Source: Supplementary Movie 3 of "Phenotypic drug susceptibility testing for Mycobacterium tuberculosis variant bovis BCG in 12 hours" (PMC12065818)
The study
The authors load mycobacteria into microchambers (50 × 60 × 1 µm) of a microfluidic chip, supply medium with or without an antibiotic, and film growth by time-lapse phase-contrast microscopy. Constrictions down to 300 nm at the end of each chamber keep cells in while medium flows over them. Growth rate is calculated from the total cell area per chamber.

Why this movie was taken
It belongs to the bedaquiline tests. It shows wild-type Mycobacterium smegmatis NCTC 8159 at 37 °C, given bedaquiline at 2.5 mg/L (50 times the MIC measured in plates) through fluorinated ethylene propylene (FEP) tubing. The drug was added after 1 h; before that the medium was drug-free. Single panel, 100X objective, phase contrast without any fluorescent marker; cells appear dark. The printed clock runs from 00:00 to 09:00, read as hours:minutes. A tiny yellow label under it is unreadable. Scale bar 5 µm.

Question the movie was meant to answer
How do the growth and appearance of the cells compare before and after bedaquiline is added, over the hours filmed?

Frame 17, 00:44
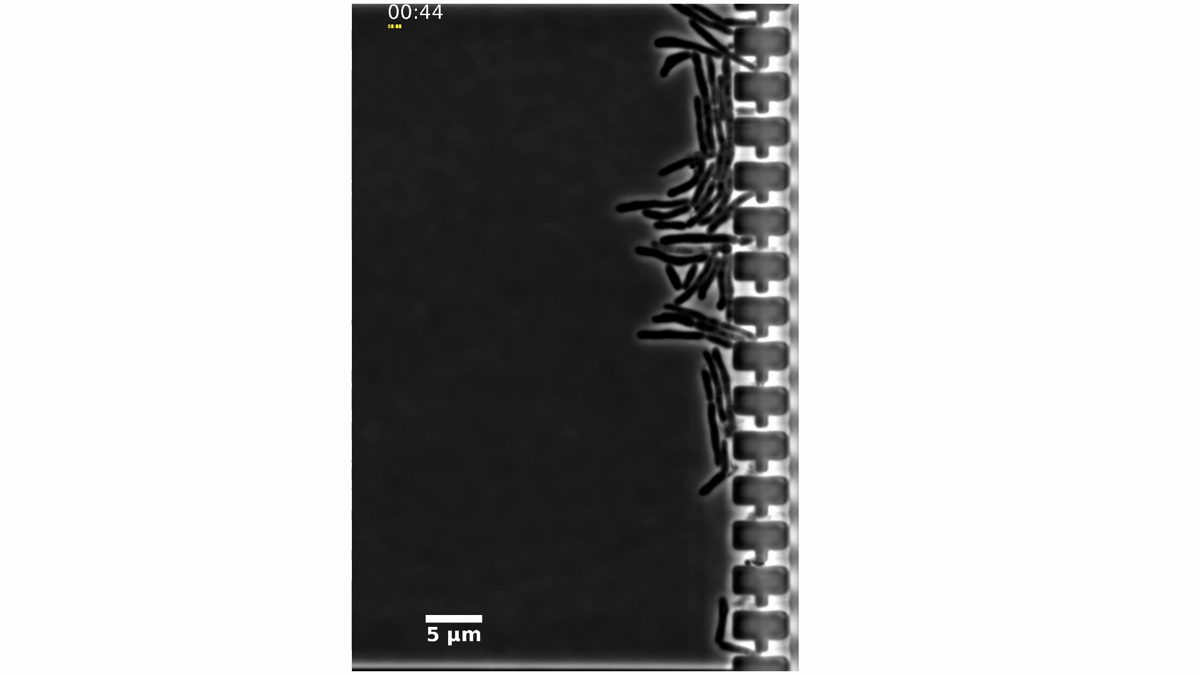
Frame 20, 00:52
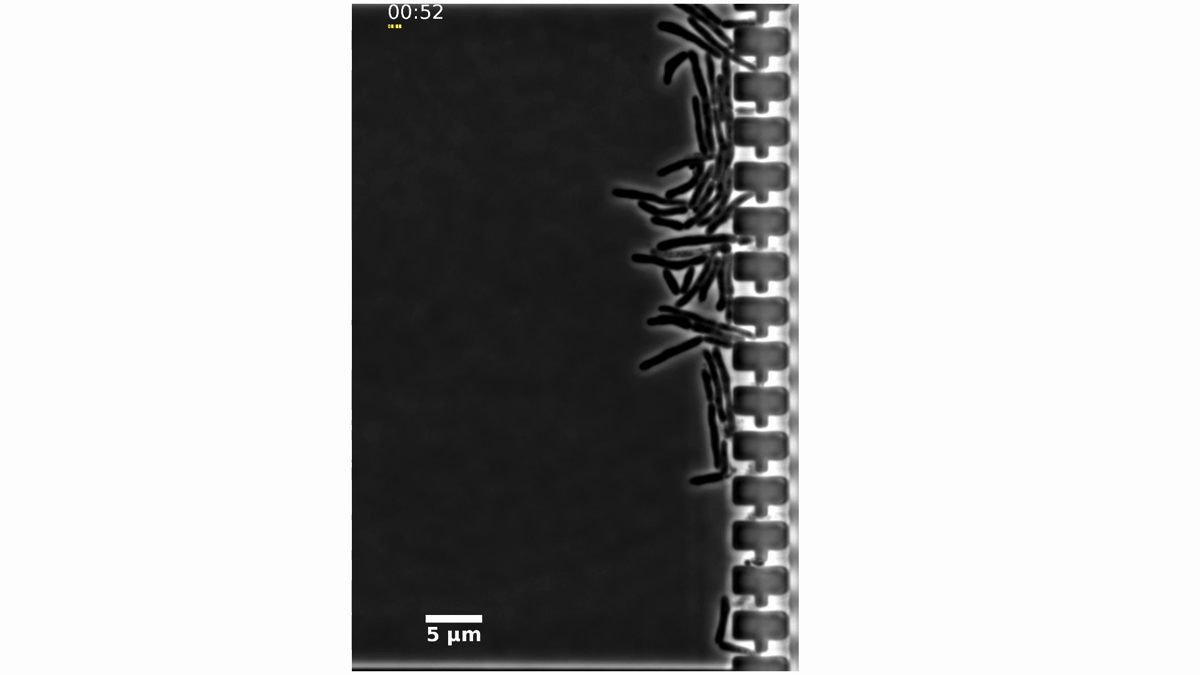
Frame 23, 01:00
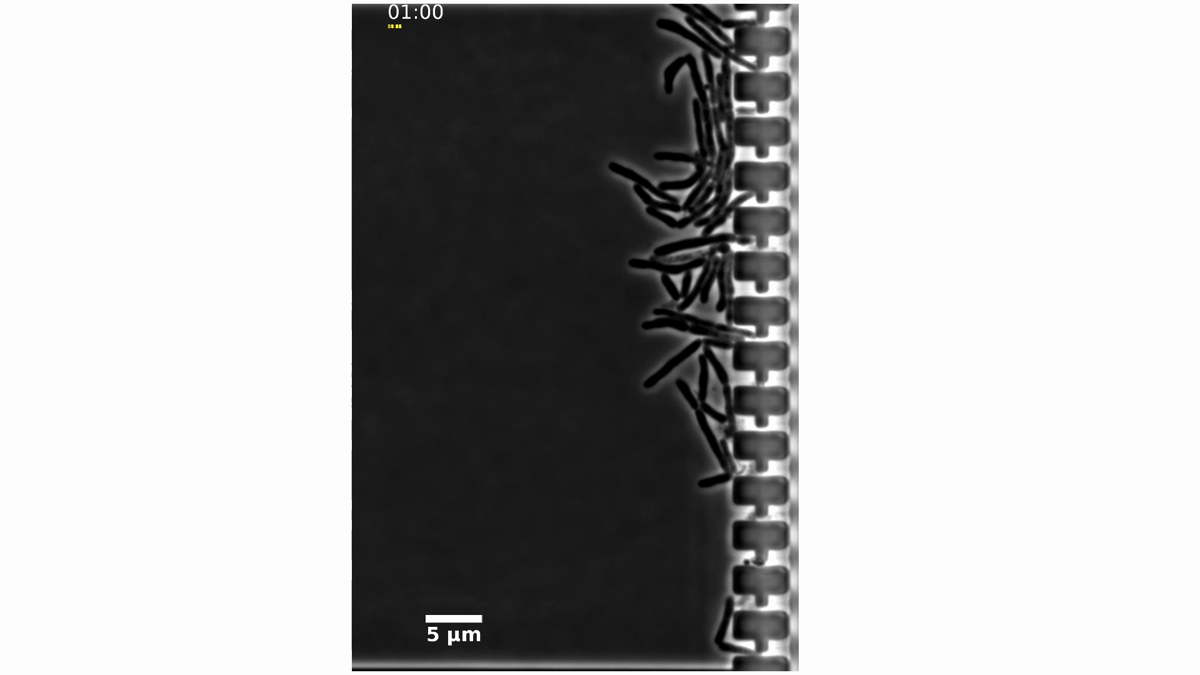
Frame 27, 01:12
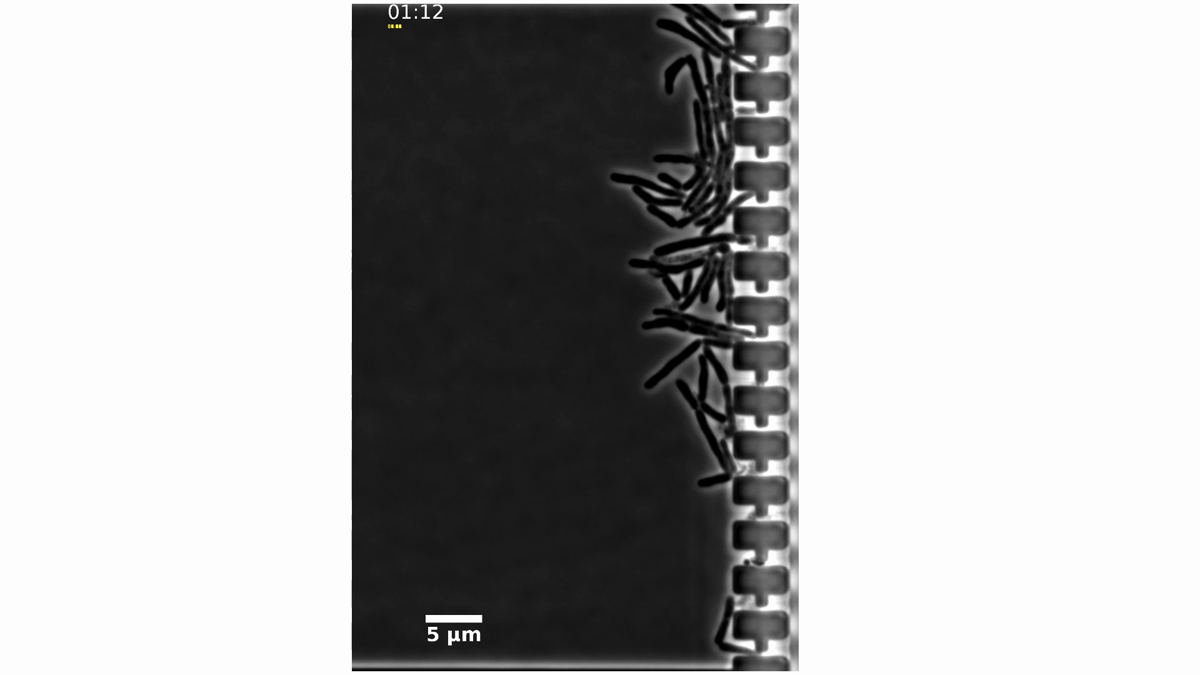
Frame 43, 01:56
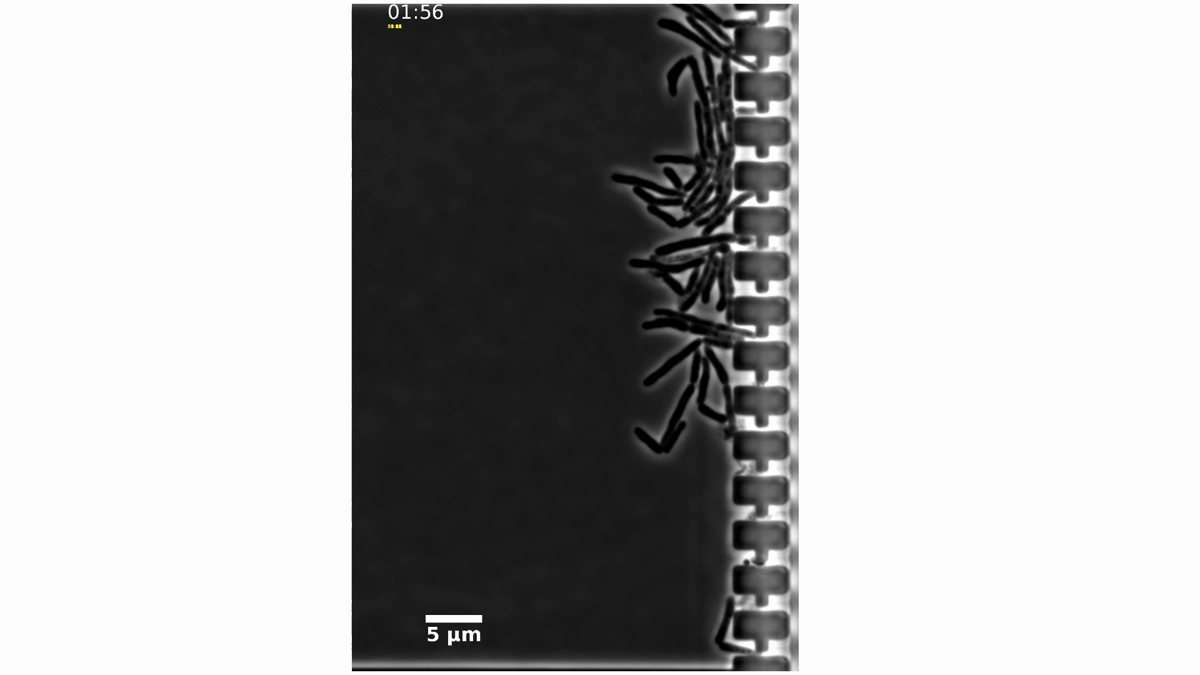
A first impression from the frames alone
Elongation stops within minutes of the scheduled switch, with no visible run-on. Seen: the curved rod grew from about 5.8 to 7.1 µm by 01:00 and exposed tips crept outward. From 01:04 the tips stand still and no rod clearly elongates later. Known: bedaquiline blocks ATP synthase, and its killing of M. tuberculosis is delayed, so some run-on from glycolysis or stored ATP might be expected. Inference: wall growth either tracks ATP supply with almost no buffer, or cells actively shut down elongation before ATP runs out. The medium change itself, such as a pressure, temperature or oxygen step, is the main rival, and no frame exists at 00:56.

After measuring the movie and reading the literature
Bedaquiline halts mycobacterial growth within minutes
In one filmed colony, the bacteria stopped enlarging within about 10 minutes of the scheduled switch to bedaquiline and stayed almost the same size for eight hours; the paper already reports fast, lasting inhibition, although its smoothed graph appears to spread this sharp stop over an hour.

Mycobacteria lengthen at their poles, so the total area of dark cell in the chamber is a direct reading of growth. What could not be tested comes first: there is no drug-free switch with this tubing, no resistant mutant, no ATP measurement and no marker of drug arrival. The result below is from one colony and one individually measured rod.

In the hour before bedaquiline, area grew at 0.33 per hour, a doubling in about two hours. From 01:00 to 01:04 it did not grow; by 01:48 it had shrunk by 2.8%. It then stayed nearly flat, with a slow rise of 0.016 per hour after 05:00, so growth is not strictly zero. A broken-line fit to area puts the stop at 62 min (60-64), though a decline spread from 54 to 70 min is not rejected. The curved rod agrees: 3.26 µm at 00:52, 3.57 at 01:00, then 3.54-3.60. The images at 01:00 and 01:04 almost coincide.

Some measurements point the other way. Skeleton length, a noisier proxy, breaks at 53.5 min and prefers a slow ramp. Area growth was already somewhat lower over 36-52 min. No image exists at 00:56, and the colony is displaced across that gap. Area rose 6.5% there, more than growth predicts; the authors attribute such rises to a pressure drop, and Movie 2 shows one too. Swelling could hide a few minutes of run-on or early slowing. 'Within about 10 minutes' is the safe statement.

The medium change alone is an unlikely cause: both M. smegmatis chambers in Movie 2 keep growing after 1 h. In the paper's own curves, growth recovered in ordinary tubing and fell again with fresh drug, and a lower dose gave a shallower fall.

The mechanism is untested. Delayed killing does not predict delayed growth arrest, so the expected run-on is a weak premise. Published work shows respiration changing within seconds and over 90% of ATP gone by 30 min on acetate, whereas this medium contains dextrose. Some cells still snap apart and divide after the stop.

The paper already states rapid and persistent inhibition and plots this run in Supp. Fig. 7e. My area data, passed through a 60 min trailing window, give a similar hour-long ramp, so the published slope probably reflects smoothing. What remains is a footnote on timing, not a new phenomenon.

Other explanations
1. Fluid change (pressure, temperature, oxygen) causes the lasting stop: about 10%. For: the colony is displaced between 00:52 and 01:00, and the authors attribute transient rate rises at drug addition to a pressure drop. Against: 2 of 2 Movie 2 chambers keep growing; the stop lasts 8 h. Movie 2 is a different run, and FEP tubing was not tested there.
2. Transient swelling hides a few minutes of run-on or of early slowing: about 50%; it can coexist with the best explanation. For: 6.5% gain in 8 min against about 4.4% expected, then 1.5% shrinkage by 01:28 and 2.8% by 01:48; the rifampicin mask in Movie 2 jumps from 16,609 to 17,381 px in about 5 min. It affects timing, not the stop.
3. Gradual slowdown beginning before 01:00: about 20%. For: skeleton fit and area over 36-52 min. Against: area break at 60-64 min; curved rod still lengthens across 00:52-01:00.
4. Segmentation, focus or repeated frames: about 3%. Against: checks.
5. DMSO carrier: about 3%. Not controlled in this movie; recovery in Supp. Fig. 7a-c and slower responses to other drugs in Fig. 3 argue against it.

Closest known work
Nearest: PMC12065818 (opened; source), same experiment and same conclusion of rapid, lasting inhibition; left as new is only the sharper timing in one chamber. PMC6606801 (opened passages): M. smegmatis on acetate loses over 90% of ATP after 30 min at 5 µg/ml bedaquiline, viability kept; no minute-scale single-cell growth in what I read. PMC12695928 (opened passages): bedaquiline redirects respiration within seconds in M. smegmatis, greatly diminished in AtpE D32V; respiration, not elongation. PMC10776010 (opened passages): bedaquiline softens the M. smegmatis surface by about 20%, CCCP rapidly by about 35%, with elongation resuming after CCCP removal; no bedaquiline arrest timing in the passages read. PMC8262966 (opened passages): bedaquiline lowers an ATP/ADP sensor ratio; no growth timing. PMC3948051 (delayed killing; cited): could not be opened.

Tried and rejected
Threshold of 30 fell throughout, because it tracks background and halo, and was set aside. Skeleton length was tried as a second growth measure; it disagrees on timing and is kept as evidence against. Switch as the cause: Movie 2 masks continue to grow; the RIF mask later falls (-0.056 /h over 160-238 min), from drug effect or mask loss. Movie 4: 4,876 to 5,088 px between 02:40 and 02:50, then 4,994-5,207 to 04:30 and 5,505 by 06:40; noise of similar size, weak support only. Not done: rod-by-rod length counts beyond the curved rod. Movies 1 and 5 not opened.

